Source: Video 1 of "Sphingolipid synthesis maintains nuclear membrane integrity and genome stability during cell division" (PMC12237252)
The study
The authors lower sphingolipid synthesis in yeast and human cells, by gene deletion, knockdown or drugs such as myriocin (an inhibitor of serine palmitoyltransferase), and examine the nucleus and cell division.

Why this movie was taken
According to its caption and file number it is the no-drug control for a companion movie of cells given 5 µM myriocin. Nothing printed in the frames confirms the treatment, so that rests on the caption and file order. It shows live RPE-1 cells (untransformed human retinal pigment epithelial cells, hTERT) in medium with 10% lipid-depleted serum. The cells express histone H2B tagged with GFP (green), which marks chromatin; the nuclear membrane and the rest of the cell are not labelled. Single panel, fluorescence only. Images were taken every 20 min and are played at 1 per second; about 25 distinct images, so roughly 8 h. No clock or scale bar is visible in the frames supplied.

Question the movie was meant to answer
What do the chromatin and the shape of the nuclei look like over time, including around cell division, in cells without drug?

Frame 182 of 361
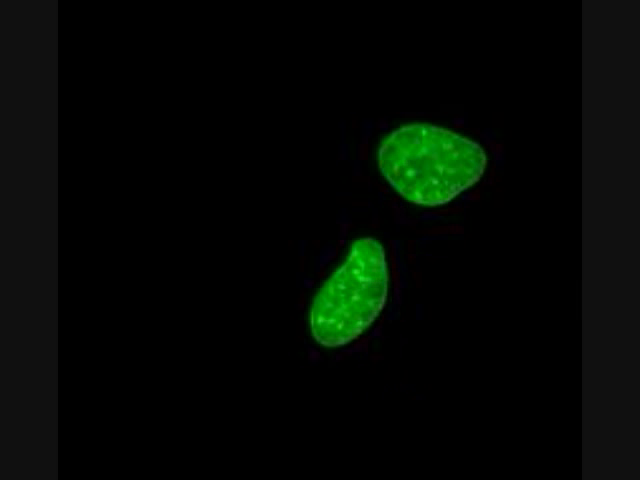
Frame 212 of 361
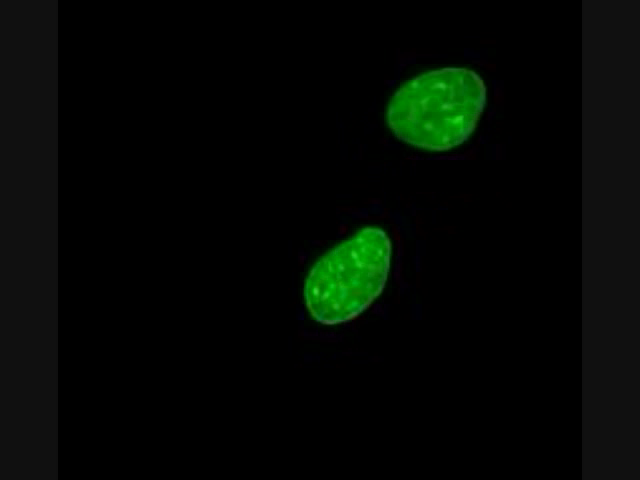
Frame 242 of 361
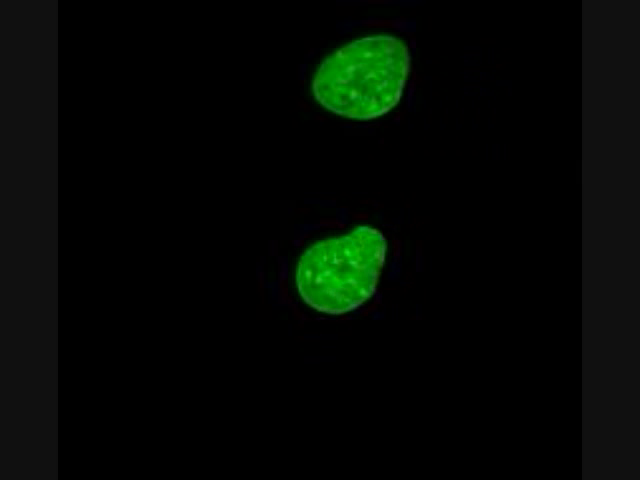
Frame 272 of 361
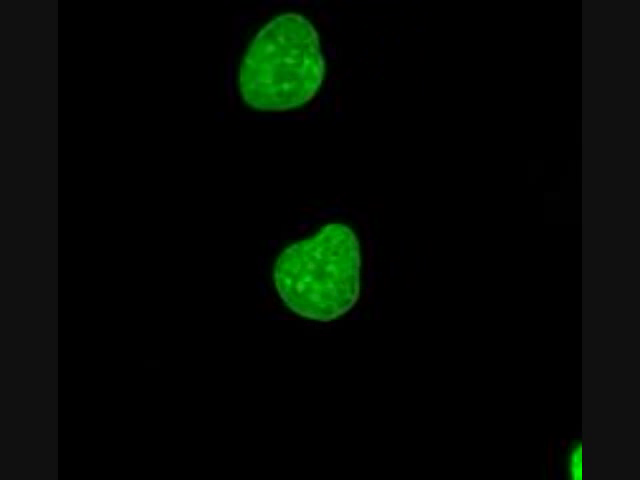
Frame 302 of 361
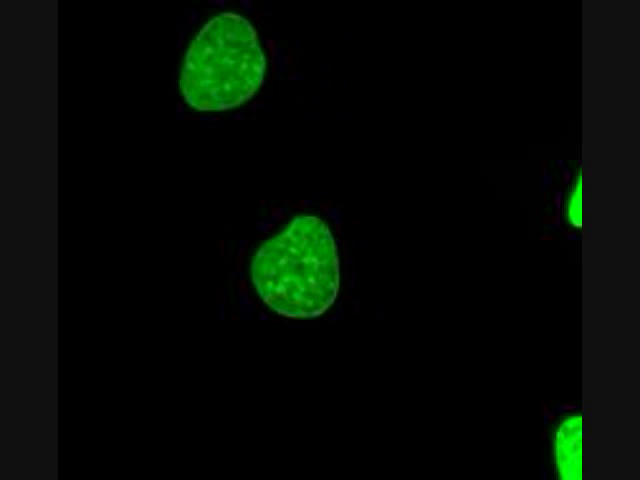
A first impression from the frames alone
A recurring nuclear knob stays on the sister-facing end and turns roughly as the sister's bearing changes. Frames: the narrowed end or knob is present at 182, reduced at 212, sharp at 242, broad at 272-302 and waisted again at 332, always at the end nearer the sister. By eye it swings from roughly 20-40 degrees off vertical to near vertical, while the line to the sister swings the same way by a similar or larger angle, with the knob lagging. Repeated reloading of one site suggests a fixed local cause. Inference: a centrosome or microtubule bundle facing a persisting intercellular bridge, a soft lamina patch, or a lasting fold. A tether or centrosome would explain the turning better than a random weak spot, although nuclear rotation carrying a weak spot would look similar. One cell and one plane make this suggestive only.

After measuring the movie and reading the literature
Nuclear bump mostly turns with its own nucleus
After one untreated human cell divided, a bump on one daughter nucleus seemed to follow the sister cell, but the chromatin pattern inside turned roughly along with the bump, so the simplest reading is a lasting shape feature carried by ordinary nuclear rotation, although what made the bump could not be tested.

Untested first: H2B alone cannot show a bridge, centrosome, microtubules or soft lamina, and only one control pair exists. A texture match free of any outline influence was not run. The cause of the knob is therefore open.

The movie follows one untreated RPE-1 division in 13 distinct images, about 4 hours. The reader's knob is real: in 7 of 7 images from frame 152 the lower nucleus has a narrowed end or bud beside a concavity, sharpest at 242 and 332. Some waxing may be focus, since area and signal rise at the end in this nucleus only.

The link to the sister is weaker. The knob lies within 45 degrees of the sister in 7 of 7 images, but these are serially dependent. From 182 to 242 knob and sister bearing turn in opposite directions, and only afterwards together. Zero-lag correlation is 0.11. A lag raises it to 0.86-0.88, on six or five points. How far from the sister the knob ends up, about 13 to 33 degrees, depends on how it is measured.

I then asked whether the chromatin inside turns too. In 2 of 2 nuclei it does, roughly. The lower knob follows texture with r = 0.89 and a residual of 8 degrees, against 25 for the sister; the upper corner with r = 1.00 and 3 degrees. Texture of the right nucleus beat that of the wrong one in 15 of 16 steps. Against this, one lower step (7 to 8) favours a near-flip in one version of the match and the small turn in another; I used the small turn. One of five lower two-step checks fails, and two of six lower steps differ by 13-14 degrees. The upper corner also correlates with its sister bearing (0.90, but 0.07 step by step), while pointing 101-158 degrees away from it in 7 of 7 images.

In the myriocin movie, nuclear ends line up with the sister in 4 of 4 nucleus-images at frames 355-370 and 0 of 2 at 340. These are mainly ends of elongated nuclei, so alignment with the pair axis is possible and remains a point in favour of some sister-related force.

The best reading, about 65%, is a lasting shape feature riding on nuclear rotation, in this pair only. An attached centrosome fits as well as any other cause of the feature. Texture-tracked nuclear rotation is known in Caco-2 cells, and post-mitotic shape variation is well recognised. The source paper uses these movies for shape abnormality and circularity. What is left as new is small: lobe direction should be judged against nuclear rotation before a tether is invoked.

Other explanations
Centrosome or microtubules fixed to one envelope site, making the knob and perhaps turning the nucleus: about 20%. Compatible with co-rotation; no marker. Fig. 10 shows control centrosomes close to the envelope.
Force fixed in the cell frame (squeeze, neighbours, elongation along the pair axis): about 8%. For: in Video 2 nuclear ends line up with the pair axis at 355-370. Against: the knob should not follow texture.
Bridge or tether pulling the sister-facing end: about 7%. For: within 45 deg in 7 of 7 images; lagged r 0.86-0.88; Video 2 alignment in 4 of 6 nucleus-images. Against: opposite turning over 182-242; the upper nucleus's sharp corner lies 101-158 deg from its sister in 7 of 7 images; the lower nucleus rounds up (eccentricity 0.82 to 0.56) while centre distance grows 139 to 218 px. The 7 images are serially dependent, nearer to one observation than seven.
Focus change in one plane: may add to the waxing and waning, because lower area and total signal rise at the end (5988 to 7214 px; 776 to 860) while the sister's stay level. It does not explain rotation.

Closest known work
Nearest: PMC12387757 (opened at passages): isolated Caco-2 nuclei rotate about 50 deg/h, tracked by nuclear texture. Same: texture-tracked whole-nucleus rotation, at comparable speeds (lower-nucleus steps here 24-60 deg/h; upper 0-108). Differs: cell type, persistent one-way rotation, no knob, no daughter pair. 
PMC10308086 (opened at passages): different nuclear shapes arise from cumulative post-mitotic deformations; a model, no rotating knob.
PMC8933627 (opened at passages): centrosomes move toward the cytokinetic bridge, and it notes other work with irregular motions; no nuclear knob in the passages read.
PMC4350100 (opened at passages): lobulated nuclei after mitosis on YB-1 loss in HeLa; perturbed cells.
Left as new: only the description that, in one pair of RPE-1 daughters, a knob and a corner ride on the rotating nucleus. Searches of titles and abstracts found no paper measuring lobe angle against sister bearing; that is weak evidence of absence.

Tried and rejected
Knob following sister at zero lag (r 0.11). Both daughters facing each other in the control (1 of 2). Myriocin rotation as a repeat: first step after mitosis ambiguous (0.58 vs 0.54), later steps mostly small (4 to 24 deg), so not informative. First disc-matching script returned nothing and was rewritten. Last two searches were refused, so the nuclear-rotation literature was not fully searched. My first draft said Video 2 gave 0 of 1 for sister-facing; the numbers do not support that and it is corrected.

